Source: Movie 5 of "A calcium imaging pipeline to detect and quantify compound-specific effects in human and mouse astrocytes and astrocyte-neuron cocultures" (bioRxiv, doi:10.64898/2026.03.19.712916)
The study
The authors film calcium signals in cultured mouse and human astrocytes, detect individual events with AQuA software, and measure how added compounds change their fluorescence, amplitude, frequency, duration and area.

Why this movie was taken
It is part of testing the pipeline with a reference compound, the purinergic receptor agonist ATP (50 µM), in human cells. The cells are iAstrocytes, made from the iPSC line BIHi005-A-1E by inducible NFiB and Sox9 expression, grown without neurons. They are loaded with the calcium dye Cal520-AM (2 µM; brighter when calcium rises), shown in false colour; no colour key is given, but dark purple to pale yellow presumably means low to high signal. Single panel, widefield, 40x air objective, 37°C. A printed label reads "Baseline" in the first frame and "ATP" in the last. The methods give 300 ms between astrocyte frames; no clock is printed, playback speed is not stated, and about half the file's frames appear to be duplicates. Scale bar 100 µm.

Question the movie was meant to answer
Does calcium signal in these human astrocytes differ between baseline and ATP, and if so where, when and in which cells?

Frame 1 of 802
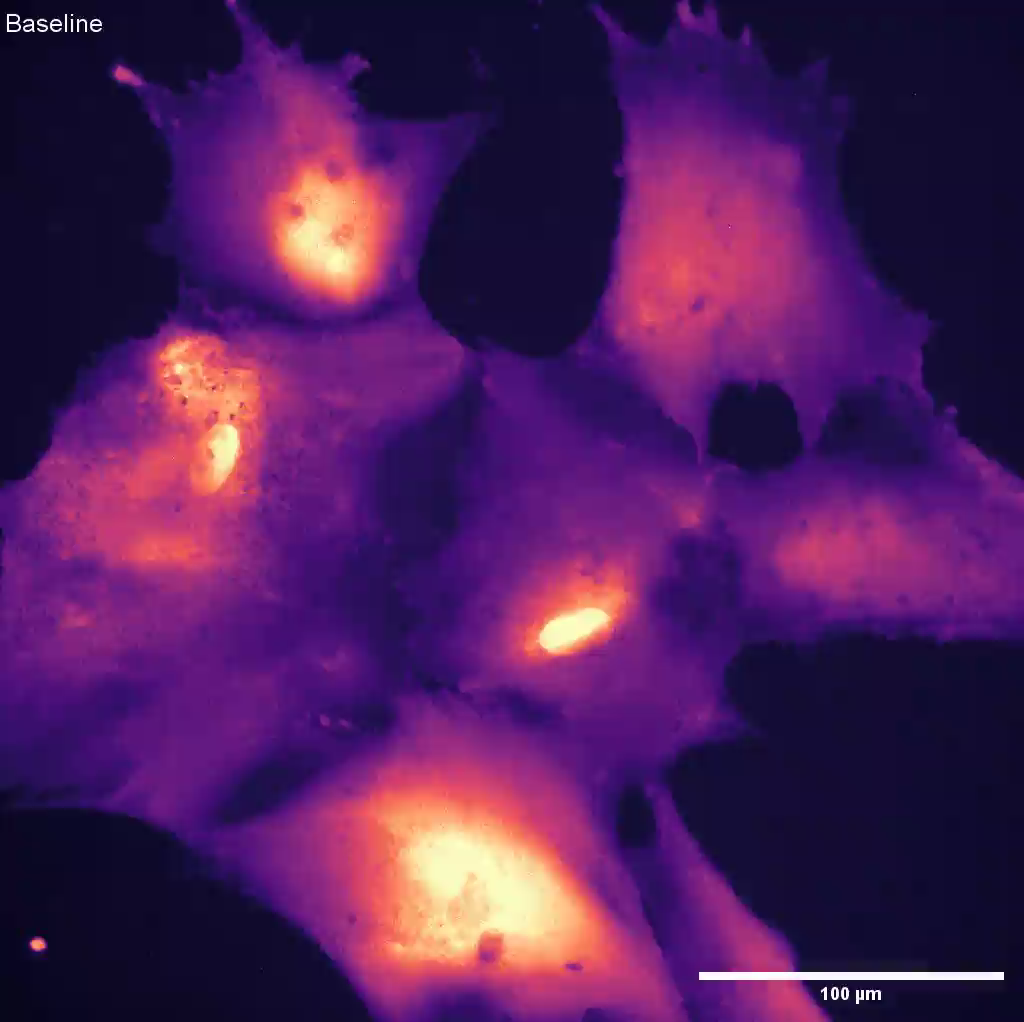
These are human iPSC-derived astrocytes without neurons, spread into broad, thin sheets that touch along ragged borders and leave bare gaps between them. Astrocytes do not fire action potentials; much of their signalling runs through cytosolic calcium. In astrocytes generally, extracellular ATP acts on Gq-coupled P2Y receptors, phospholipase C makes IP3, and IP3 receptors release calcium from the ER. P2X channels can add influx, while SERCA and plasma-membrane pumps restore the resting level. Neighbours may also be recruited through gap junctions or released ATP. Adding 50 µM ATP tests whether these cells have that machinery and whether all of them use it alike.

At baseline, the cells already differ: Cal520 is strongest over the cell bodies, especially in the lowest large cell and the upper left one, and weak in the thin margins. Because Cal520 is not ratiometric, this probably reflects cell thickness and dye loading as well as resting calcium, so one frame cannot show which cells are active. The compact bright ovals in two central and left-hand cells are nucleus-sized, about 20 µm long, and are probably dye-rich nuclei, though small overlying cells are possible. The brightest regions look near the top of the display range, so further rises there could be hidden; the dim cells and margins should reveal a response best.

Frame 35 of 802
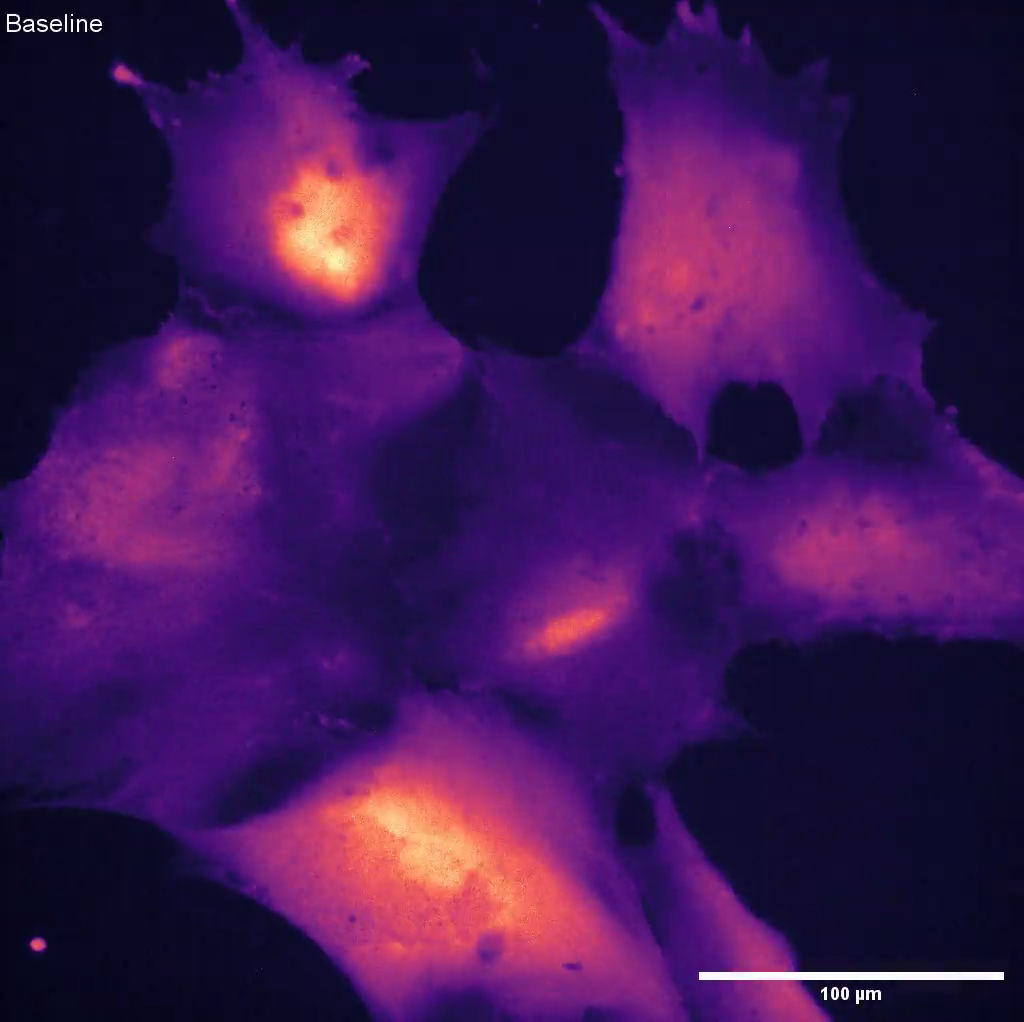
These astrocytes are already signalling before ATP, each on its own schedule. In the left-hand cell a calcium rise repeats: as the first fades, the nuclear area dims before the upper edge. Then the nuclear area lights up again while the edge is still quiet, the edge follows about 30 µm away roughly half a second later, and both fall, the nucleus first. The repeated order suggests a wave inside one cell, probably IP3 receptors releasing ER calcium near the nucleus and recruiting neighbouring stores, with SERCA and plasma-membrane pumps ending it. The cycle takes about 3 s.

The central cell, including its oval, loses about 40% of its signal without rebound, probably recovering from a rise that began before filming. The centre and right of the lowest cell also decline, but its left side creeps up by about a quarter, so this cell is not simply recovering; a slow local leak or small releases may be building there. Bleaching alone is unlikely to explain the central cell's fall, because the upper cells lose only about a tenth. No spread between cells is evident.

This corrects the first note: much of the initial brightness in the left-hand, central and lowest cells was elevated calcium, not just thickness or dye loading. The left oval's place in the cell's cycle favours a nucleus.

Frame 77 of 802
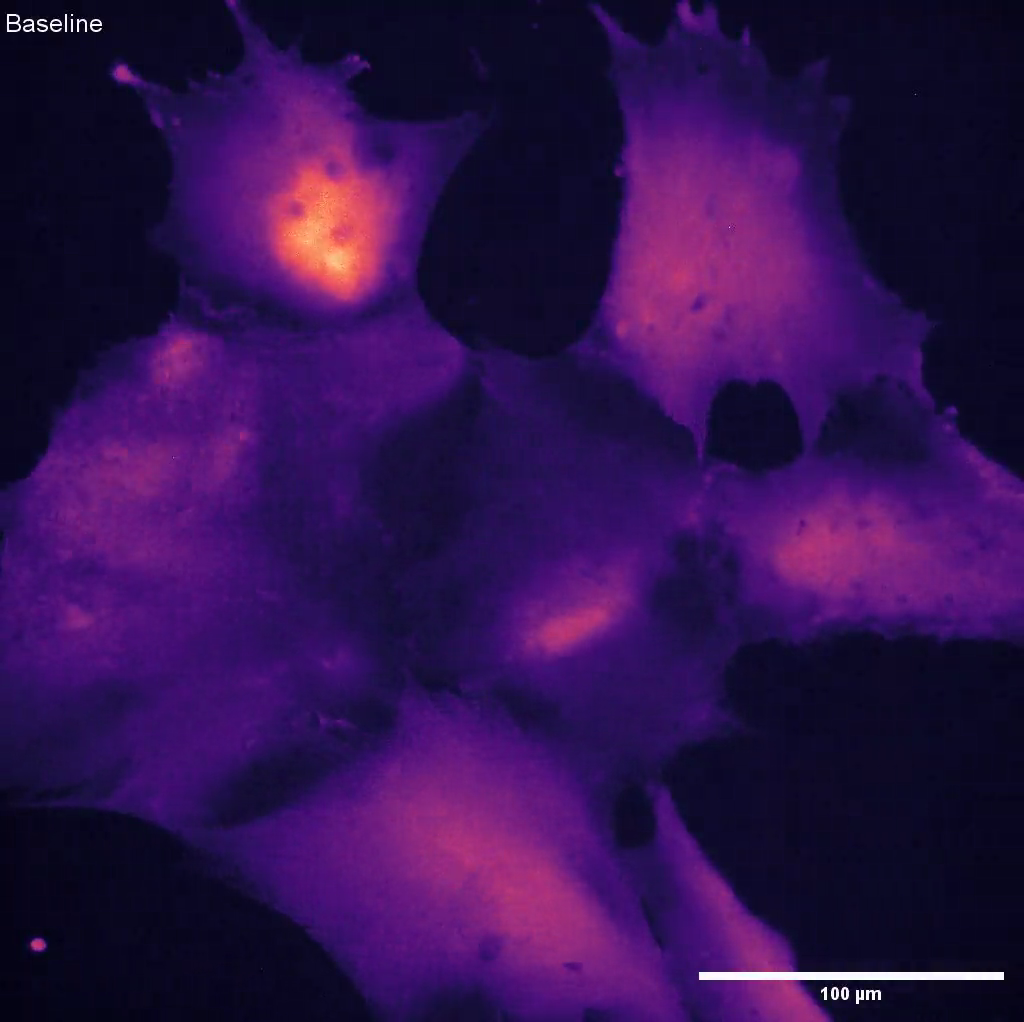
The lowest cell fires a large calcium transient with no ATP added. Cal520 rises first and hardest on the cell's left side, where it had been creeping up, and reaches the display ceiling within about 0.6 s. The signal then crosses about 50 µm to the middle of the cell in a little over a second and spreads right while the left margin is already dimming. This fits ER release through IP3 receptors, which regenerates as calcium sensitises neighbouring channels. The fall takes several seconds, probably SERCA and plasma-membrane pumps, and the central and right-hand parts dim last. The cell ends dimmer than it began, so its earlier level was still raised.

As this transient starts, the upper right cell lights only in its lower left process for about 2-3 s and the rise does not invade its body. This looks like a local release too weak to recruit the rest of the cell. The two cells do not touch, so the shared timing may be chance.

The left-hand cell cycles twice more, nuclear area then upper edge, about every 3.5 s; the broad body below the nucleus follows or coincides. The touching central cell mostly keeps dimming, so the large transient shows no clear spread to it.

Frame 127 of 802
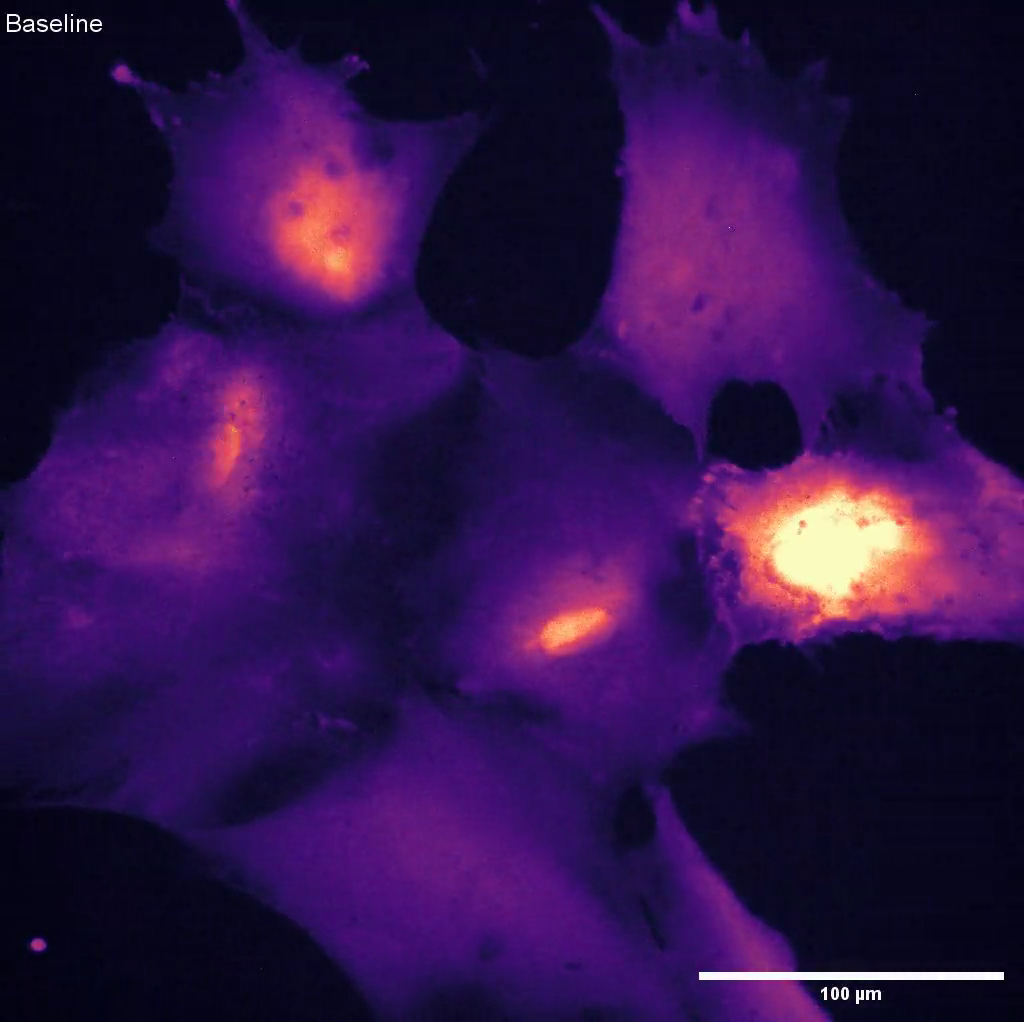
The right-hand cell now fires a large spontaneous transient, apparently building up to it. Cal520 first rises faintly at the left side of the cell body and lingers there for about 2 s. Then a nearby patch about 20 µm wide jumps to the display ceiling, and within roughly another second the rise fills most of the cell body and reaches its ragged left border. This fits local IP3-receptor release crossing a threshold, after which calcium recruits neighbouring stores. The far right arm responds only weakly so far, perhaps because it is thin or because the wave is slow to enter it. The core stays saturated while the rim starts to dim, so its true peak is hidden.

The central cell has reversed its long decline, brightening gradually, mainly in the oval, by more than half. Its clear rise starts before the right-hand cell's surge, but shortly after the faint prelude on the side of that cell facing it. Order alone therefore does not settle whether the two are linked; a small transfer of IP3 or released ATP is possible, as is coincidence.

The left-hand cell keeps its roughly 3 s rhythm, while the lowest cell continues recovering. With no ATP yet, the baseline already contains oscillations, slow ramps and large transients.

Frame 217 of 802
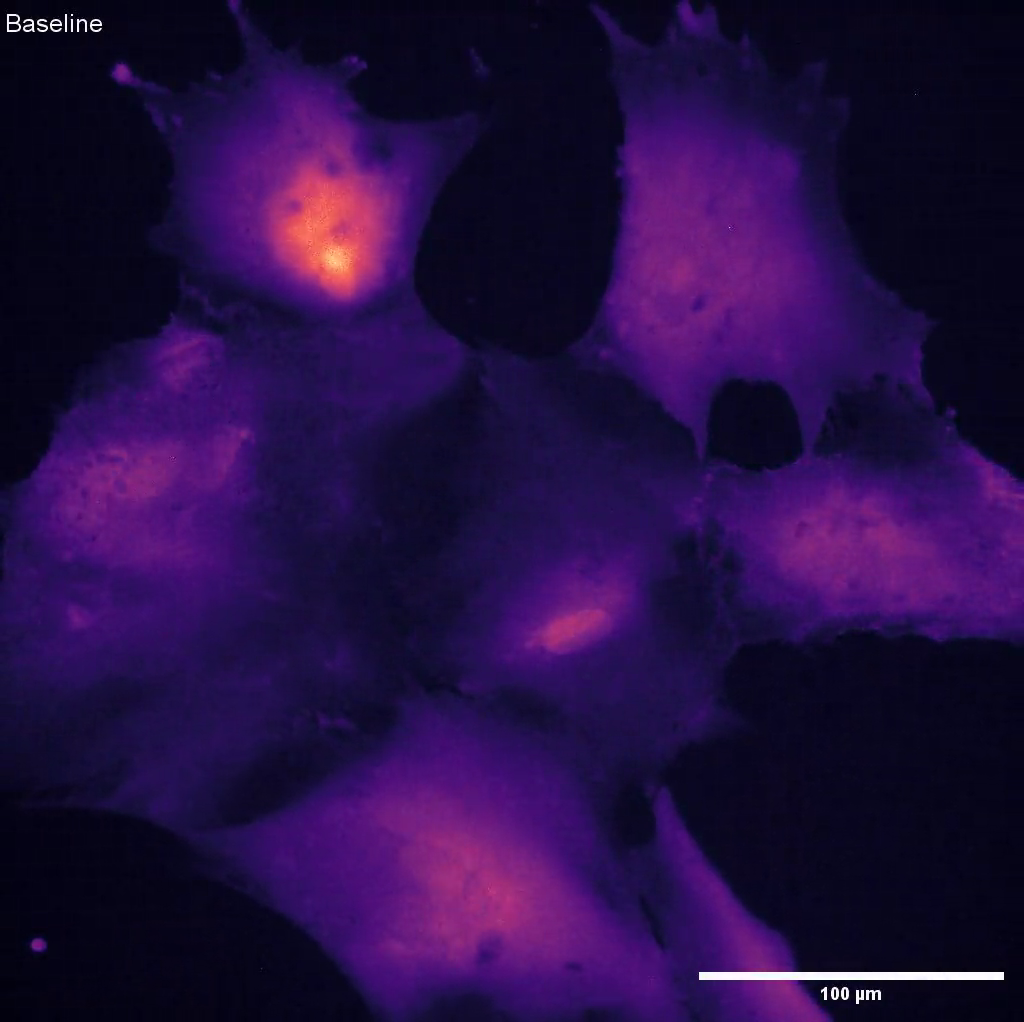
The right-hand cell's transient becomes a burst of calcium oscillations, still without ATP. After the first surge, Cal520 falls and returns to the display ceiling twice, with peaks about 4.5 s apart. Calcium stays raised between peaks, then drops well below those troughs. Probably, calcium first opens IP3 receptors and then inhibits them, while SERCA refills the ER; falling IP3 could end the burst, though this may only be a deeper trough. The first surge also reaches the right arm strongly, so its weak response earlier was mainly delay, not thinness.

The lowest cell fires again, more weakly. The rise starts on its left side, as before, and moves into the central patch, which stays raised. The upper right cell repeats its local event in the lower left process for about a second, again without invading its body.

The left-hand cell's rhythm slows and blurs during the middle of this burst, then recovers. In its clearest late cycle calcium starts beside the right-hand nuclear oval, reaches the upper edge within about 0.3 s, then crosses the second oval and the broad body while the first oval is already dimming. That order supports an origin near the nucleus. The central cell peaks early and then dims smoothly through its neighbour's oscillations, so no cycle-by-cycle coupling is evident.

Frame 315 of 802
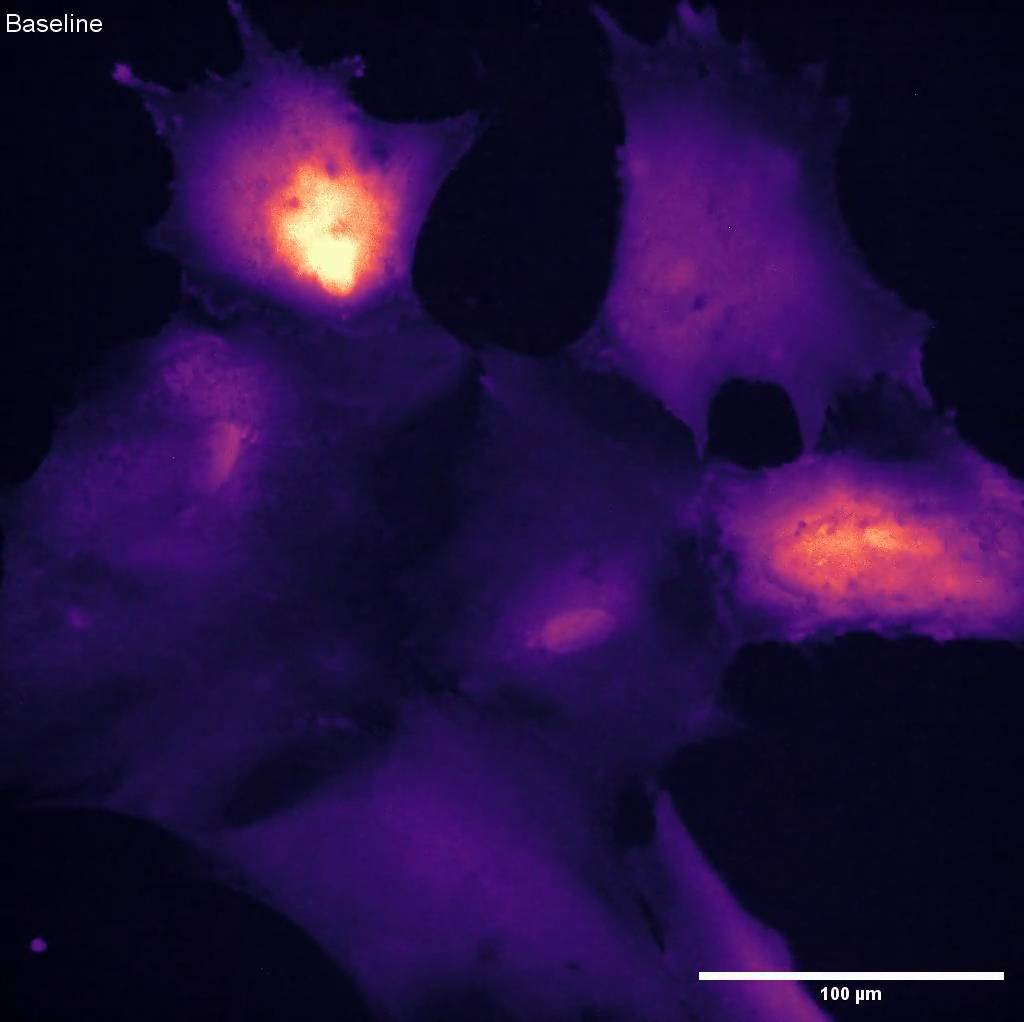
The upper left cell, quiet until now, fires the largest and longest baseline transient so far. Calcium rises first at the lower end of its cell body, and within about 2-3 s more the whole thick region exceeds the display ceiling. Recovery is far slower: about 10 s later, Cal520 remains above its starting level. Prolonged IP3-driven ER release, perhaps with store-operated influx, could outpace the pumps, though clipping hides the true peak. The left-hand cell just below keeps its own 3 s rhythm throughout, so neither a spread nor a reset is evident.

The lowest cell fires again, but in the opposite direction: its right and central parts rise first and the left side follows about a second later. Release can therefore start at either end of this cell, perhaps wherever stores and IP3 receptors have recovered most. It then falls to its dimmest level yet.

The right-hand cell stays quiet for roughly 11 s, so its burst really had ended, before calcium rises again on the left of its body and spreads into the right arm. That repeated start suggests a preferred release site. The upper right cell briefly brightens in its lower process for the third time, again a local event that fails to spread through the body.

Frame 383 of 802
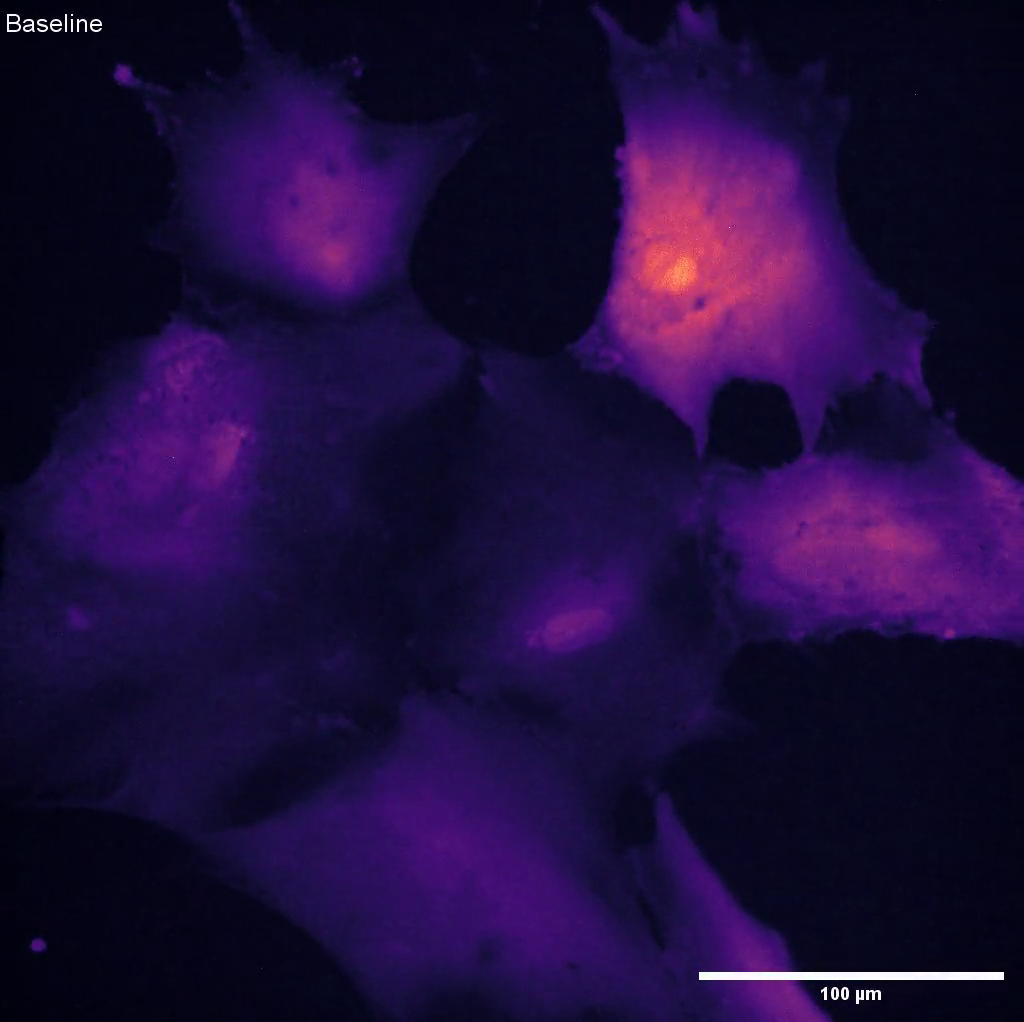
The upper right cell, previously limited to brief events in its lower process, now raises calcium across its whole body while still at baseline. Cal520 climbs gradually, then steeply, over roughly 3-4 s, strongest around the nuclear region. The lower process, its earlier hot spot, rises only weakly, so this event does not grow out of that site. The broad ramp shows no clear wavefront, probably because IP3-receptor release begins at many sites, though slow Ca2+ influx is possible. The right-hand cell, which it touches through thin processes, had peaked repeatedly without this response, so triggering by that neighbour is unproven.

The upper left cell rebounds slightly and its core stays saturated for about 2 s more, then it loses most of its signal within about 5 s. Its lower end, where the rise began, clears last, as if release persisted there; thickness could contribute. Its slow recovery was therefore partly a sustained plateau, not just weak pumping.

The right-hand cell enters a second burst, with peaks about 4 s apart, while the left-hand cell keeps its rhythm of just over 3 s. The central and lowest cells stay quiet.

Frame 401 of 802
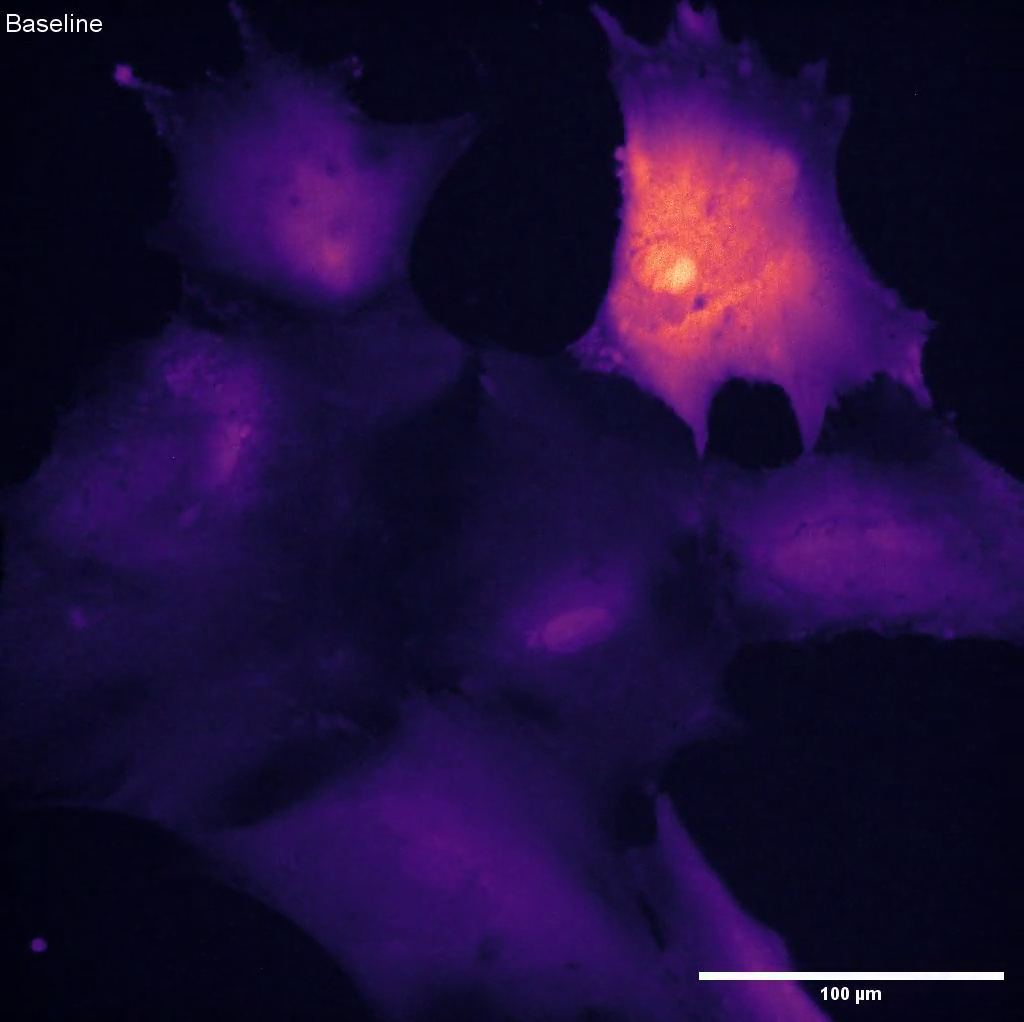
The upper right cell's calcium rise slows and reaches a rounded peak, suggesting that release or influx is coming into balance with SERCA and plasma-membrane pumps. Cal520 climbs for about another 2 s, holds briefly, then starts to fall slightly. The whole cell body brightens together, still with no wavefront. The nuclear oval is brightest, particularly on one side, but dye enrichment or thickness there could explain this as well as higher calcium. Most of the cell stays below the display ceiling, so this peak is better resolved than the earlier clipped ones.

The touching right-hand cell moves the opposite way, falling into a trough as its neighbour peaks, with at most a faint upturn at the end. This weakens the case for rapid coupling through their thin processes.

The left-hand cell dims, with the broad body the last part to fade, then begins another rise at its right-hand nuclear side while the upper edge is only starting and the body stays dim. This is the same starting point as in earlier cycles, so the release site beside the nucleus looks stable. The other cells change little, and ATP is not yet labelled.

